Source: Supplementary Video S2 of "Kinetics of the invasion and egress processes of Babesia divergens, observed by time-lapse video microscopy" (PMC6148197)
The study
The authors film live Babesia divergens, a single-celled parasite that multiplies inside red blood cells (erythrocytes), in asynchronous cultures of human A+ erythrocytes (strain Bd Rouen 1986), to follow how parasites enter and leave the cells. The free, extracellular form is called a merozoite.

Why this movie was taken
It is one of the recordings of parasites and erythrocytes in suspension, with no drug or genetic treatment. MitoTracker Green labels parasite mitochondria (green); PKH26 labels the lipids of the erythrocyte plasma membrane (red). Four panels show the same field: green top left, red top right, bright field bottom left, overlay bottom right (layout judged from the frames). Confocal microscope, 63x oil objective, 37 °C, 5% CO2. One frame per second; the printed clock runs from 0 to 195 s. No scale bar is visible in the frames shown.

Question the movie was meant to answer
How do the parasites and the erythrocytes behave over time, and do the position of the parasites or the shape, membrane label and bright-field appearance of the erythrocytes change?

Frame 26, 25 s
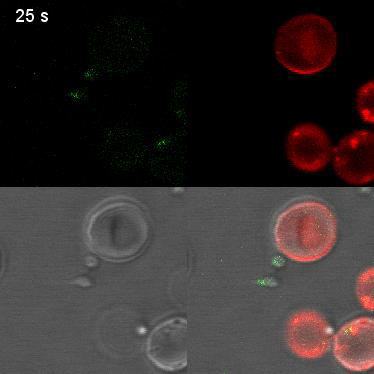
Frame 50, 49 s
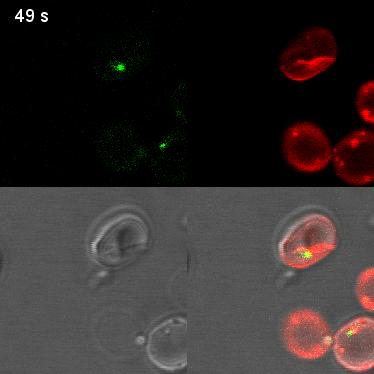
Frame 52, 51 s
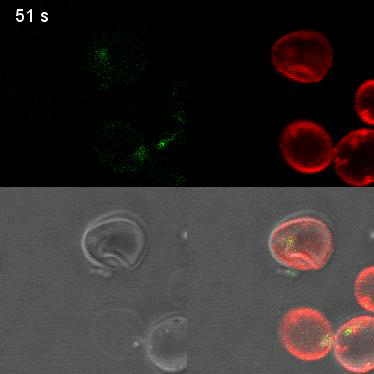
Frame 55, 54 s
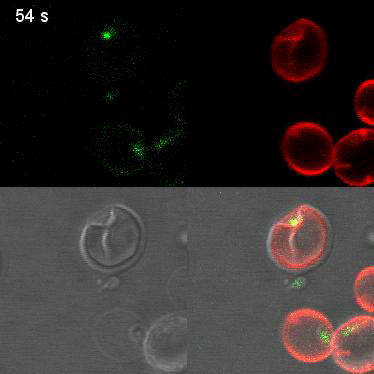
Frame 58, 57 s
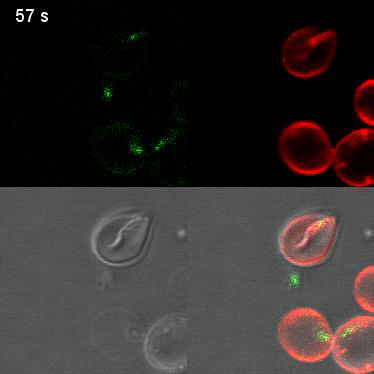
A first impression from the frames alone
One parasite stays motile within its burst host's ghost for about three minutes after three siblings left. Seen: three merozoites leave within about two seconds. A fourth reaches the rim at 12 s, then sweeps along the rim and across the ghost from 13 to 195 s without clearly crossing the PKH26 outline. It is still motile at the end. Inference: it is trapped because the breach resealed, or stayed open but was too small or hard to find, while haemoglobin escaped. That would separate membrane permeabilisation from a usable exit. Alternative: it glides over the outer surface of the ghost.

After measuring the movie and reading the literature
A left-behind parasite keeps swimming inside its emptied host
After three sister parasites leave a red blood cell and it turns pale, a fourth shows past its edge in one frame, returns, and keeps moving within the empty membrane for the remaining three minutes; the paper already counts such retained parasites.

What cannot be settled comes first. There is no z-stack, extracellular dye or known section thickness, so neither the parasite's side of the membrane nor the state of any hole is proved. This is one event.

Four merozoites occupy the lower erythrocyte. Three leave from its upper-left side between 7 and 9 s. Over the same seconds the host loses bright-field contrast, from 72 to 18 by 16 s, while the upper erythrocyte does not. The fourth is seen inside at 9-11 s. At 12 s the first reader's account needs correcting: its mitochondrial signal lies about 7 px outside the bright-field rim peak, bright field shows a protrusion, and nothing remains inside. One second later it is back. One frame cannot separate an opening from a membrane bulge.

From 13 to 195 s it moves almost continuously, slowing from roughly 1.4 to 0.8 um/s on an inferred scale, and is not seen to leave in 177 tracked frames. In 9 of these its centre is near the ring. It does not prefer the rim.

Is it inside? From 51 s the focal plane cuts the ghost as a PKH26 ring. The in-focus parasite lies inside the ring in 76 of 76 detections, and more than 5 px inside in 46; the other 30 are too near the membrane to count. Free merozoites are scored outside by the same test, though they were 13-16 px away, not attached. Before 51 s the section is off-equator and cannot decide. The inside position is well supported, not proved.

By eye, 3 of 5 other movies (S3, S7, S12) show a retained motile merozoite within a ghost, for about 58, 32 and 60 s. In S9 the last one is freed; S4 cannot be judged. Some were chosen knowing that the text mentions retention, so this is no frequency.

The source paper knows this class of event: it counts 28-36% of the load as unreleased for the three commonest small stages, plots it in Fig. 5, pictures it in Fig. 3, and says merozoites move freely inside the host. Fig. 2 shows this very ghost and parasite, with a legend saying four are exiting against three in the video legend.

The proposed lesson, that permeabilisation is separable from escape, is already shown in B. divergens: cytochalasin-treated parasites permeabilise but do not leave, and the host stays intact (PMC12872469). What is left is a dwell time for one untreated, motile straggler and a one-frame emergence. Resealing, a small or collapsed hole, and failure to find it remain untested.

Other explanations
1) Gliding on the outer face (~0.08). For: f13; positions at the ring; ambiguous section before f52. Against: 46 of 76 detections well inside an equatorial ring, 0 of 76 beyond it. A flattened ghost or thick section would weaken this, and the outside controls were 13-16 px away, not attached.
2) Left at f13 and re-entered (~0.04). For: one frame outside. Against: back within 1 s with no invagination or red vacuole seen, and still pear-shaped and moving, unlike the invader of the upper erythrocyte.
3) Why it stays, if inside: resealed (~0.3), or open but too small, collapsed or not found (~0.6), or parasite defect (~0.1). Contrast fell from 35 (f13) to 18 (f17), which suggests leakage for some seconds; nothing tests later times. These numbers are judgement.
4) f13 is a membrane-covered bulge, not an opening (~0.4 as the reading of f13). The red section was off-equator and could miss a covering membrane.
5) Passive drift (<0.05): large steps while the ghost stays in place; no motility inhibitor was used.

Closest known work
Nearest: PMC6148197 (source, opened): same movie; retention counted, plotted and pictured. Left as new: one dwell time and track, and the f13 emergence and return.
PMC12872469 (opened; preprint PMC10002801 seen in search only): B. divergens. Motility is needed for escape but not for permeabilisation; the permeabilised host stays intact; 'failed egress from a permeabilized cell' is pictured in protease-knockdown parasites; calcium triggers motility. Same separation of permeabilisation and escape; differs in being induced and perturbed, here untreated and still motile.
PMC3323635 (opened at passages): B. bovis merozoites glide at 1.2 um/s; cytochalasin blocks egress. Similar speed; no straggler in the passages read.
PMC5612957 (abstract opening only): heparin traps P. falciparum merozoites in perforated erythrocytes; another parasite, drug-induced.
PMC6030552 (abstract opening only): the P. falciparum motor drives invasion, not egress.

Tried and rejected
Rim-following: positions match a uniform disc. Return to the exit side: 54% of frames 14-51 within 45 degrees (chance 25%) but only 4 visits; 20% in f52-106, 39% in f111-196, overall rank 0.86 among sectors: not established. Ghost swelling: apparent radius rises from 18 to 25 px, but the section moves from off-equator to equator, so not claimed; the paper reports shrinkage. First green-blob test counted membrane label (183 'outside' blobs, nearly all in those listed on the ring) and was replaced by a brighter threshold. The first red outline was dented and gave spurious positions outside it (up to 1.2 radii); not used. The f13 peak in a check belonged to a sibling; corrected in a check.

